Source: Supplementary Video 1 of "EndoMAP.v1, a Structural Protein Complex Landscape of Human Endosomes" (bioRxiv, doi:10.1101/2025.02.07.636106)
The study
The authors purify early endosomes from human cells, use cross-linking and native-gel mass spectrometry with AlphaFold structure prediction to map which endosomal proteins may contact each other, and test selected candidate pairs in cells.

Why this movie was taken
It is part of the follow-up of one candidate pair, CLCN3 (a chloride-proton antiporter) and TMEM9 (a transmembrane protein). Living human SUM159 breast cancer cells express both tagged proteins from transfected plasmids: TMEM9-GFP (green) and mCherry-CLCN3 (mCh-CLCN3, magenta). No drug treatment is described. Spinning disk confocal, 100x objective, 37 °C. The large left panel is the two-colour overlay, where similar green and magenta signal looks white or pale. The white box marks a small region; the two right panels appear to enlarge it, TMEM9-GFP above and mCh-CLCN3 below. The clock runs from 00:00 to 02:00 (min:s), 25 frames, so probably about 5 s apart. Scale bar 10 µm. Whether frames are single planes or projections is not stated.

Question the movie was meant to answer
Where in the living cell is each tagged protein, and how do their distributions compare over time?

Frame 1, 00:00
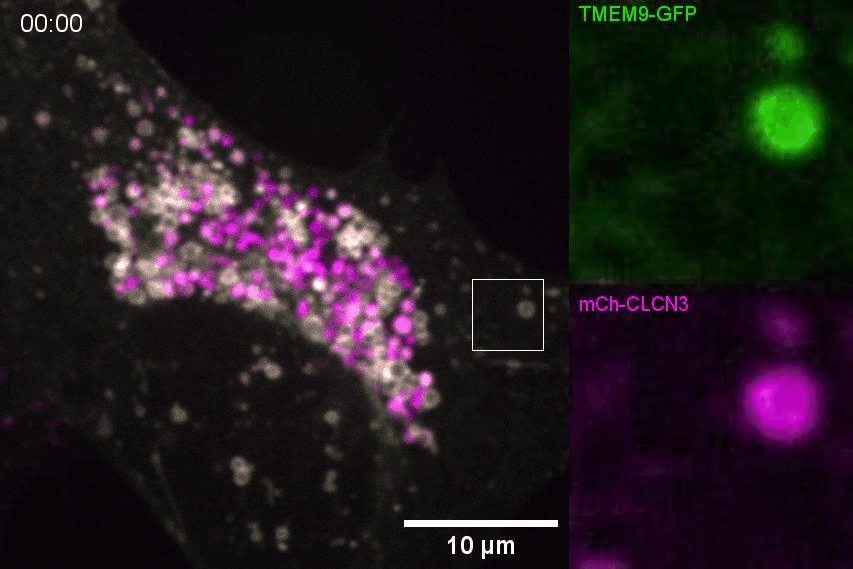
These SUM159 cells carry two tagged proteins of the endosomal system, the compartments that sort internalised cargo toward recycling or lysosomes. In other work, the V-ATPase pumps protons into endosomes while CLCN3 exchanges chloride for protons, helping to set luminal chloride and pH; TMEM9 binds CLCN3 as a partner subunit and inhibits it (PMC11962092, PMC12403049). If the two form a complex here, they should sit on the same membranes and travel together, which the movie can test, although sharing a vesicle does not prove contact.

The main cell has packed most of its labelled vesicles beside a dark oval, probably the nucleus, with fewer scattered toward the periphery. Many carry both proteins on their limiting membrane, seen as pale rings about 1 µm across. Overexpressed CLCN3 swells vesicles in HeLa cells and added TMEM9 suppresses this (PMC11962092), so these rings may reflect CLCN3 in excess of working TMEM9, though no control shows their normal size.

Other vesicles in the cluster are dominated by mCh-CLCN3 and look filled rather than ringed, though the brightest are near display saturation, which could hide a dimmer centre. They could have little TMEM9, or be lysosomes retaining degradation-resistant mCherry; the tags' likely cytosolic placement would first require membrane to be internalised. In the boxed periphery, a large vesicle and a smaller neighbour carry both proteins. The starting state is therefore extensive but incomplete overlap; whether vesicles keep both proteins as they move is still unknown.

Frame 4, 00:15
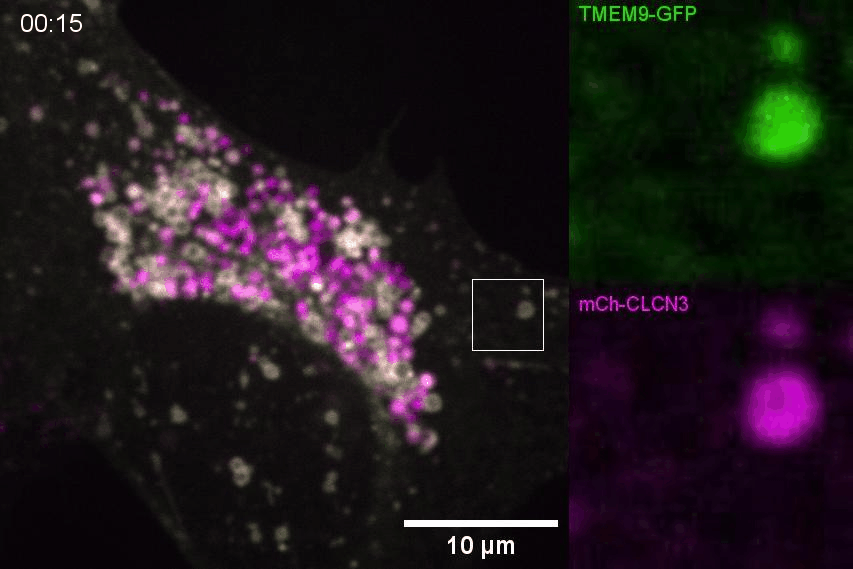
The endosomes are mostly jostling in place, and their protein composition holds steady over these 15 s. In the crowded cluster, most vesicles shift by about their own width or less and swap neighbours, while the cluster keeps its outline. Short, opposing pulls by dynein and kinesin, limited by crowding or tethering, would probably produce this; random jiggling could contribute.

The double-labelled vesicles remain double-labelled and the mCh-CLCN3-dominated ones remain so, even where they touch. The two populations are therefore not visibly mixing their membrane proteins by fusion on this timescale, which fits distinct compartments but does not say whether the second kind are lysosomes.

In the boxed periphery, the large vesicle and its small neighbour barely move and retain both proteins. That shows stable co-residence, but because they stay nearly still, it does not yet test whether TMEM9 and CLCN3 travel together.

An mCh-CLCN3-rich vesicle at the edge of this region does travel. By 00:15 it has moved roughly 1 µm out of the box, onto a faint, thin structure about 4 µm long that carries both proteins as two arms either side of a brighter body. This is probably a tubular endosome, the form from which cargo is commonly recycled, although a row of small vesicles would look similar.

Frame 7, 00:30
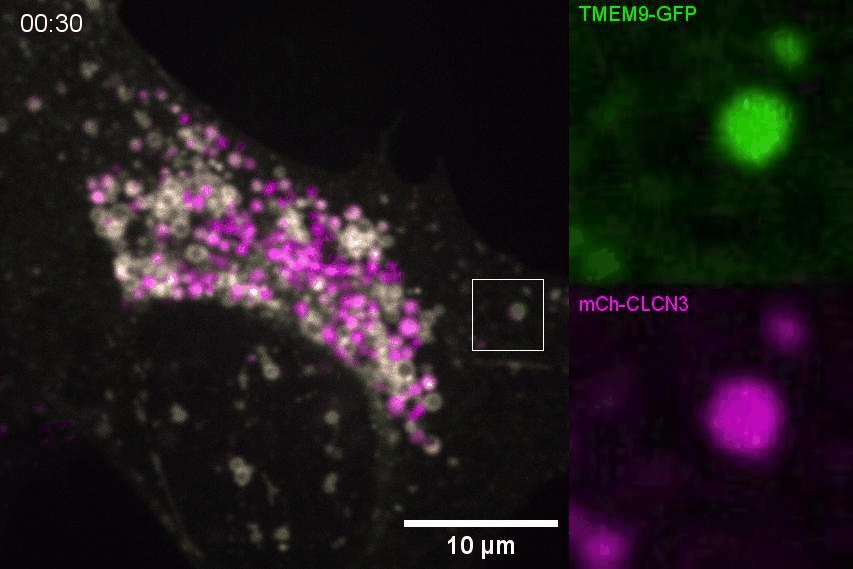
The large peripheral endosome now shifts, carrying TMEM9-GFP and mCh-CLCN3 with it, the first modest evidence that the two proteins travel together. It stays nearly still until 00:25, then moves about half a micrometre toward the perinuclear cluster by 00:30. Such a pause followed by a step would fit a brief dynein pull, though one step cannot exclude passive displacement. The small neighbour stays behind with both labels, so the two vesicles are not rigidly linked. The mCh-CLCN3 signal sits slightly ahead of TMEM9-GFP at 00:30, probably because the channels were exposed in sequence while the vesicle moved, rather than because the proteins separated.

An mCh-CLCN3-rich vesicle with weaker TMEM9-GFP enters the boxed region at the corner nearest the cluster by 00:25. It is probably the one that had moved onto the tubule-like structure: that vesicle leaves it between 00:20 and 00:25, a jump of roughly 1.5 µm. At about 0.3 µm/s this would be the fastest peripheral step so far, so motor pulling is likely. The ratio of the two proteins therefore varies between endosomes even at the periphery. The cluster itself keeps jostling, with both populations still distinct.

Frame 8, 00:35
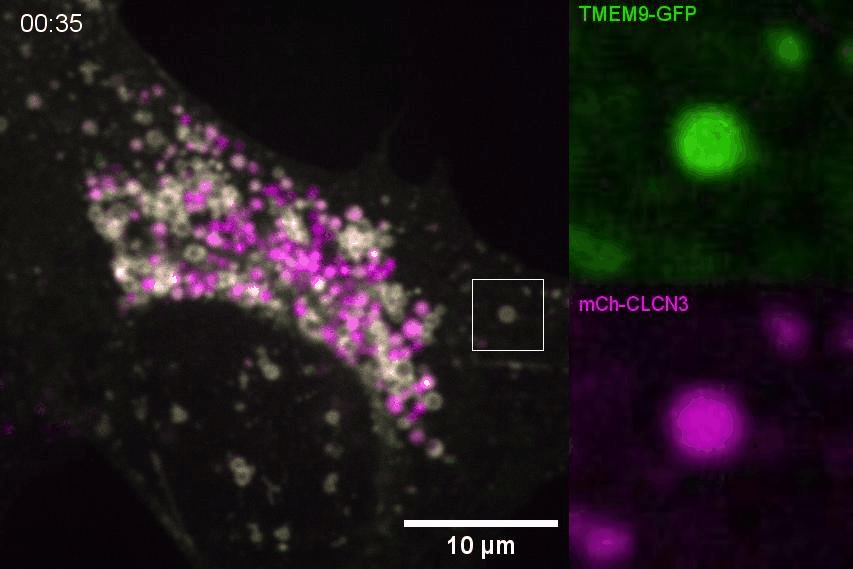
The large peripheral endosome keeps moving toward the perinuclear cluster, covering about 0.7-0.8 µm in 5 s with TMEM9-GFP and mCh-CLCN3 both aboard. This second step in the same direction makes directed transport more likely than random jostling, and dynein pulling along a microtubule is the probable cause, although neither is labelled. The average speed, about 0.15 µm/s, is below typical dynein runs reported elsewhere, so the endosome may be alternating short runs with pauses or opposing kinesin pulls.

The two signals now coincide more closely and the vesicle again appears as a pale ring, which supports the earlier view that their offset came from imaging during movement, not from the proteins separating. The co-travel evidence is stronger, but still does not show binding.

The small neighbour stays put, so the surrounding cytoplasm is not simply carrying everything along. Another faint vesicle with both proteins enters at the peripheral edge, while the mCh-CLCN3-rich one and the cluster change little.

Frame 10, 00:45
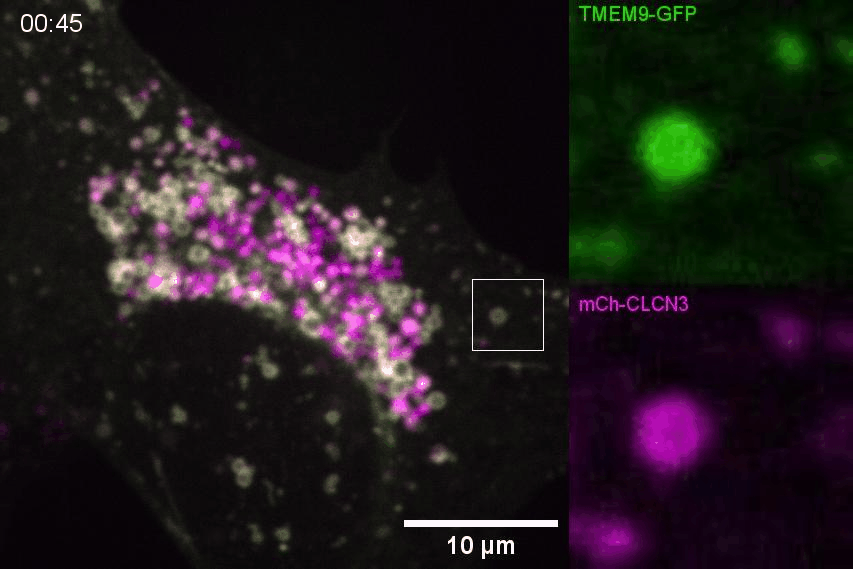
The large peripheral endosome pauses again and then resumes its inward trip with both proteins aboard. Until 00:40 it makes almost no progress toward the perinuclear cluster, shifting only about 0.2 µm sideways; by 00:45 it has stepped roughly 0.5 µm closer. This stop-and-go pattern supports the earlier suggestion of short runs broken by stalls, probably from dynein detaching, opposing kinesin or obstruction. TMEM9-GFP and mCh-CLCN3 stay superimposed through both phases, so they still behave as residents of one membrane.

The small neighbour again stays put with both labels. Beyond the large endosome, on its peripheral side, a faint TMEM9-GFP spot emerges with barely detectable mCh-CLCN3, possibly a vesicle low in CLCN3 or drifting into focus.

At the cluster's end beside the nucleus, two neighbouring vesicles part in opposite directions: an mCh-CLCN3-rich one pulls in by about 0.9 µm while the double-labelled one moves about 0.5 µm outward, most of it by 00:40. Their centres end nearly 3 µm apart. Opposite pulls on two vesicles that had been adjacent fit separate motors, or release of a contact between them. The outward one keeps an mCh-CLCN3-rich patch on one side, either an uneven membrane or a small attached vesicle.

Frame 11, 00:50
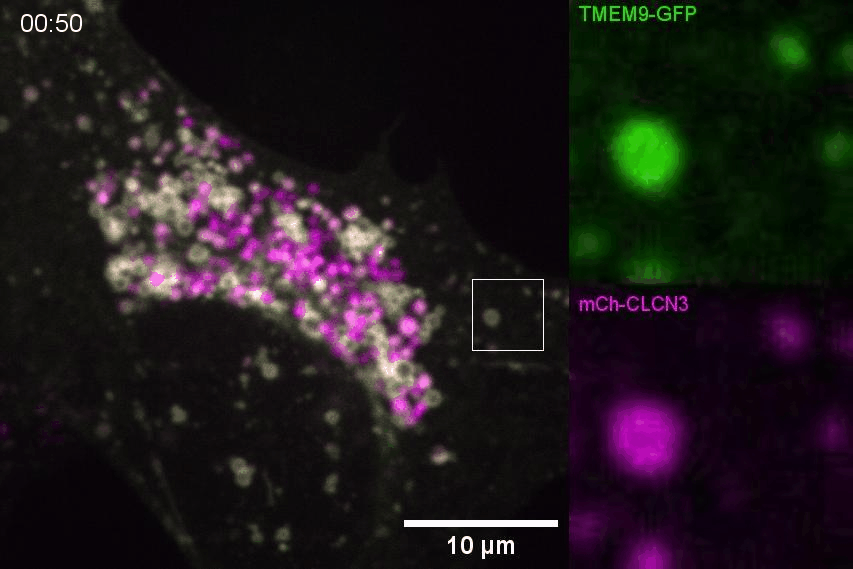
The large peripheral endosome takes another inward step, about 0.45 µm in 5 s, nearly matching the previous one, with TMEM9-GFP and mCh-CLCN3 still superimposed. Two successive steps after the stall strengthen the case for motor-driven transport, probably by dynein, and the small double-labelled neighbour again stays put.

Nearer the cluster, the mCh-CLCN3-rich vesicle seems to shift about 0.7 µm the other way, outward and sideways. The elongated TMEM9-GFP signal there resolves into a dim spot left behind and a second one travelling with the bright mCh-CLCN3. Two touching vesicles probably parted, although fission, or one vesicle leaving as another arrived, could look the same at this interval. Opposite movements so close together argue against bulk cytoplasmic flow.

The faint TMEM9-GFP spot on the peripheral side now clearly has mCh-CLCN3 too, so my suggestion that it might be low in CLCN3 looks wrong; it was probably coming into focus. The cluster only jostles.

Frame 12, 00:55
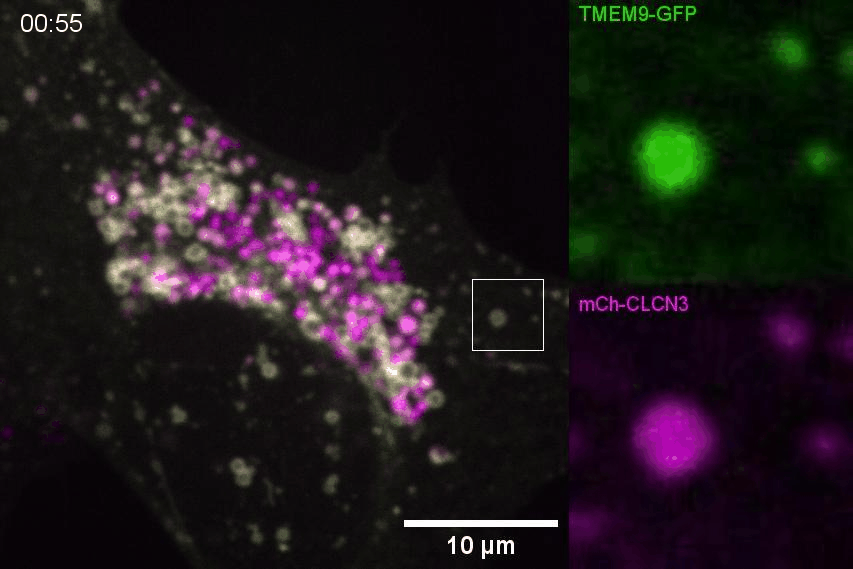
The large peripheral endosome now reverses, moving about 0.4 µm away from the perinuclear cluster in 5 s and undoing most of its last inward step. Endosomes commonly carry dynein and kinesin together, so a brief kinesin pull is likely, although dynein letting go and the vesicle recoiling on a tether would look the same. My earlier picture of an inward trip broken by stalls therefore needs widening to back-and-forth motion. TMEM9-GFP and mCh-CLCN3 stay superimposed through the turn, so their co-residence survives a change of direction, though this still does not show binding.

The faint double-labelled vesicle on its peripheral side moves about 0.3 µm inward, while the small neighbour again stays put. Opposite movements so close together point to separate forces on each vesicle rather than cytoplasmic flow.

The mCh-CLCN3-rich vesicle leaves the boxed region a second time, moving roughly 0.5 µm toward the near end of the tubule-like structure it lay over at 00:15-00:20. A return visit could mean that both lie on one microtubule track or that the two membranes exchange material; neither is shown. The dim TMEM9-GFP spot remains, and the cluster only jostles.

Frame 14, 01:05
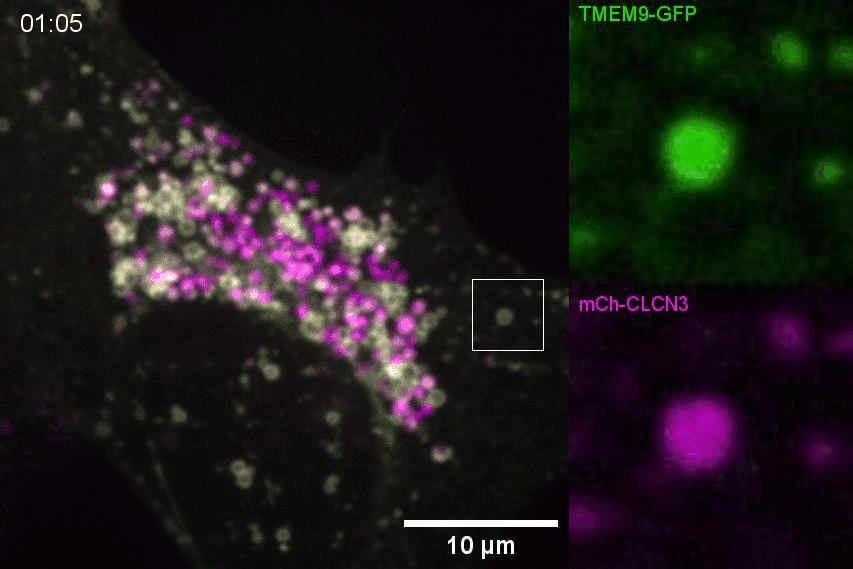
The large peripheral endosome keeps moving outward, so its reversal was more than a brief recoil. It covers about 0.2 µm in each 5 s step, putting it roughly 0.8 µm back from its position at 00:50. A tether springing back would probably move fast and then stop, so this sustained, slow retreat makes recoil alone less likely. Kinesin working against dynein or drag is one plausible cause; at about 0.05 µm/s, however, it is far slower than typical kinesin runs reported elsewhere, and local drift of the cytoskeleton or an attached organelle remains possible. The faint double-labelled vesicle also shifts outward by 01:00, then sideways, while the small neighbour stays put, so any drift would have to be very local.

TMEM9-GFP and mCh-CLCN3 remain superimposed on the large endosome, extending their co-travel. The double-labelled vesicle that appeared at the region's peripheral edge at 00:35 makes a short approach to the small neighbour, coming within about 0.8 µm at 01:00, then falls back toward the edge by 01:05. Just outside the region, the mCh-CLCN3-rich vesicle reaches the near tip of the tubule-like structure and stays there. The cluster only jostles, with both vesicle populations still distinct.

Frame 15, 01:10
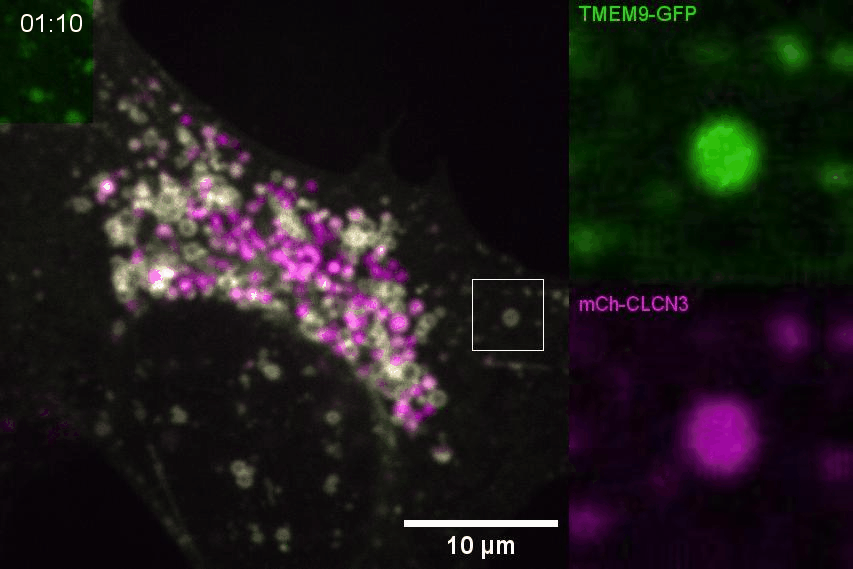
The large peripheral endosome keeps retreating from the perinuclear cluster, now about twice as fast as in the last two steps: roughly 0.4 µm in 5 s, putting it about 1.2 µm back from its 00:50 position. A stretched tether should slow as it relaxes, so this speed-up further weakens the recoil explanation. Intermittent kinesin pulling, perhaps against dynein, is more likely. Local drift remains possible, since the faint double-labelled vesicle on its peripheral side also shifts outward by about 0.2 µm, but the small neighbour and a dim vesicle on the cluster side, which carries both labels, barely move.

TMEM9-GFP and mCh-CLCN3 stay superimposed on the large endosome to within about 0.1 µm, so they have now travelled together through sustained motion in both directions.

At the cluster's far end, a TMEM9-containing vesicle seems to edge outward by about 0.7 µm, while the rest only jostles. The TMEM9-GFP patch newly overlaid in the corner is probably a display insert, not arriving vesicles.

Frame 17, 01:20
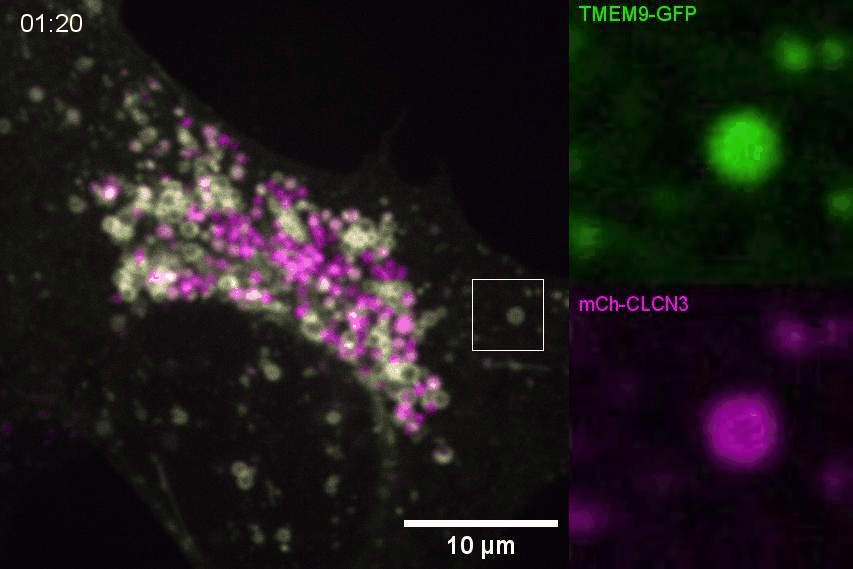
The large peripheral endosome keeps retreating from the perinuclear cluster, but unevenly. It moves only about 0.1 µm by 01:15, then about 0.3 µm outward by 01:20, which puts it roughly 1.5 µm back from its 00:50 position. The outward leg thus has the same pause-and-step rhythm as the inward one, which fits intermittent motor engagement, with kinesin probably dominating for now. TMEM9-GFP and mCh-CLCN3 remain superimposed through both phases.

The faint double-labelled vesicle on its peripheral side also stays nearly still until 01:15, then shifts sideways by roughly 0.2-0.4 µm. The shared timing keeps very local drift possible, although the two vesicles move in different directions.

The small neighbour stays put while the recently arrived double-labelled vesicle closes to about 0.6 µm. Their mCh-CLCN3 signals begin to blend, but TMEM9-GFP still resolves two spots, so this is an approach, perhaps docking, without visible fusion. The cluster only jostles.

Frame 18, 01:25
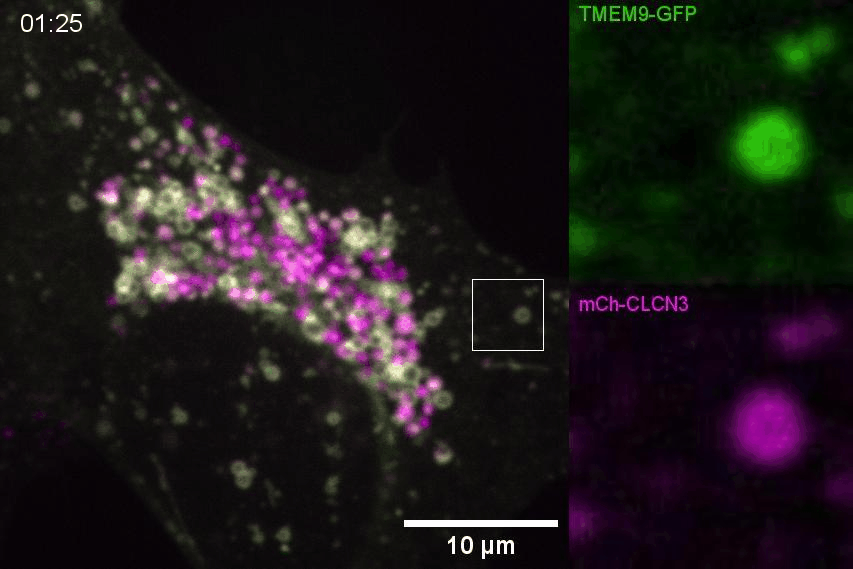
The large peripheral endosome makes another outward step, about 0.45 µm in 5 s, putting it nearly 2 µm back from its 00:50 position. TMEM9-GFP and mCh-CLCN3 move the same distance and stay superimposed, so the two proteins keep sharing this membrane. The faint double-labelled vesicle on its peripheral side shifts outward by only about 0.1 µm, letting the large endosome close the gap, while the dim vesicle on the cluster side barely moves. Shared local drift, left open earlier, is therefore a weaker explanation, and intermittent kinesin pulling on this endosome a more likely one, though the motor remains unseen.

The double-labelled vesicle beside the small neighbour closes further, to about 0.4 µm. Their mCh-CLCN3 signals now form one elongated patch, but TMEM9-GFP keeps two lobes, so the vesicles are probably touching or docking; fusion is not shown at this resolution. The perinuclear cluster only jostles, with both populations still distinct.

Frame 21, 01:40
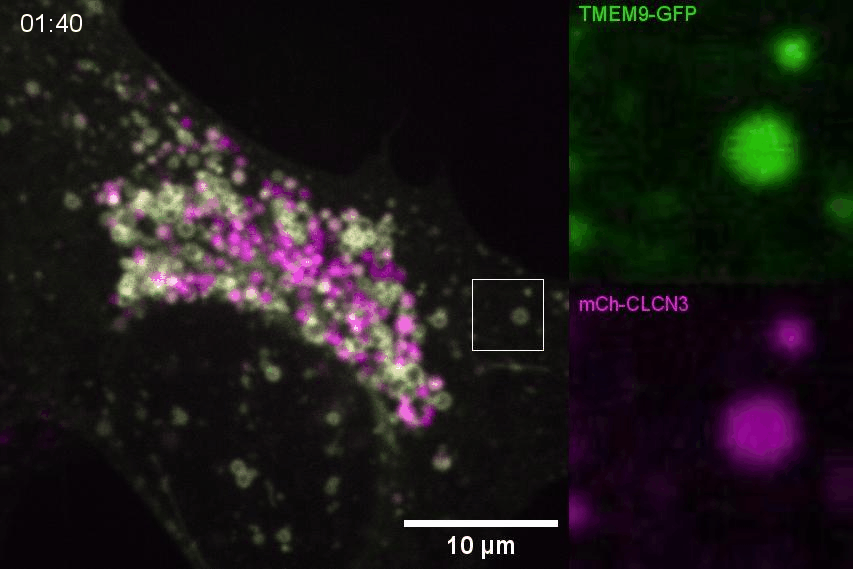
The two small double-labelled endosomes at the periphery come together until they can no longer be told apart. Their elongated TMEM9-GFP and mCh-CLCN3 patches shorten by 01:30, are nearly compact at 01:35 and form one round spot in both channels by 01:40, close to the small neighbour's original place. The spot is much brighter than either vesicle was, and in each channel holds roughly the combined signal of the pair. The arriving vesicle therefore probably did not just leave focus. This fits fusion, which in other work follows tethering and SNARE-driven membrane merger, but tight docking or one vesicle lying above the other below the resolution would also add their signals.

The large endosome's outward run ends. It shifts about 0.2 µm back toward the cluster by 01:30, then stays nearly still with both proteins superimposed, probably because its motors have disengaged or are balanced, or because it is tethered.

Just outside the boxed region, the mCh-CLCN3-rich vesicle, at the tubule-like structure's tip until about 01:35, starts moving off toward the cluster by 01:40, without visibly merging with it. At the cluster's end beside the nucleus, mCh-CLCN3-rich vesicles bunch more closely but stay distinct from the double-labelled ones.

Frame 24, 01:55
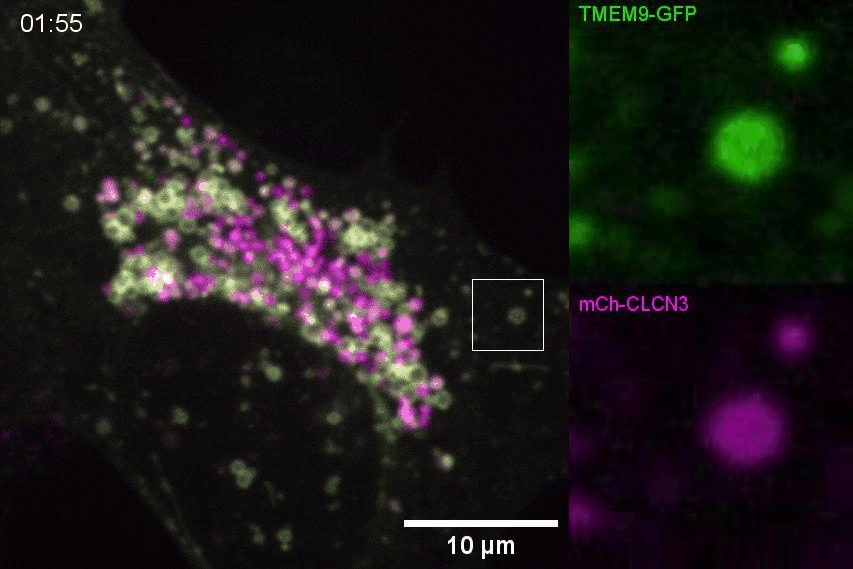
The large peripheral endosome stays nearly still until 01:45, shifts about 0.2 µm toward the perinuclear cluster by 01:50, then halts again. Its outward run has therefore not resumed; a brief dynein pull would fit, but so would slack in a tether or passive jiggling. TMEM9-GFP and mCh-CLCN3 remain superimposed on it at rest and during the shift.

The two small double-labelled endosomes that came together remain one compact spot in both channels, now for about 20 s, and it keeps roughly their combined signal apart from slow fading. That makes a fleeting overlap or the loss of one vesicle from focus unlikely and favours fusion, though stable tight docking would still look the same.

The faint vesicle on the large endosome's peripheral side dims in both channels and is almost lost by 01:55. No matching vesicle appears just beyond the box, so it probably drifted out of focus; bleaching should not single it out. The mCh-CLCN3-rich vesicle that left the tubule-like structure's tip seems to continue about 0.9 µm toward the cluster, while the structure stays in place, so the two were not permanently joined. The cluster mostly jostles, and its double-labelled and mCh-CLCN3-rich vesicles remain distinct.

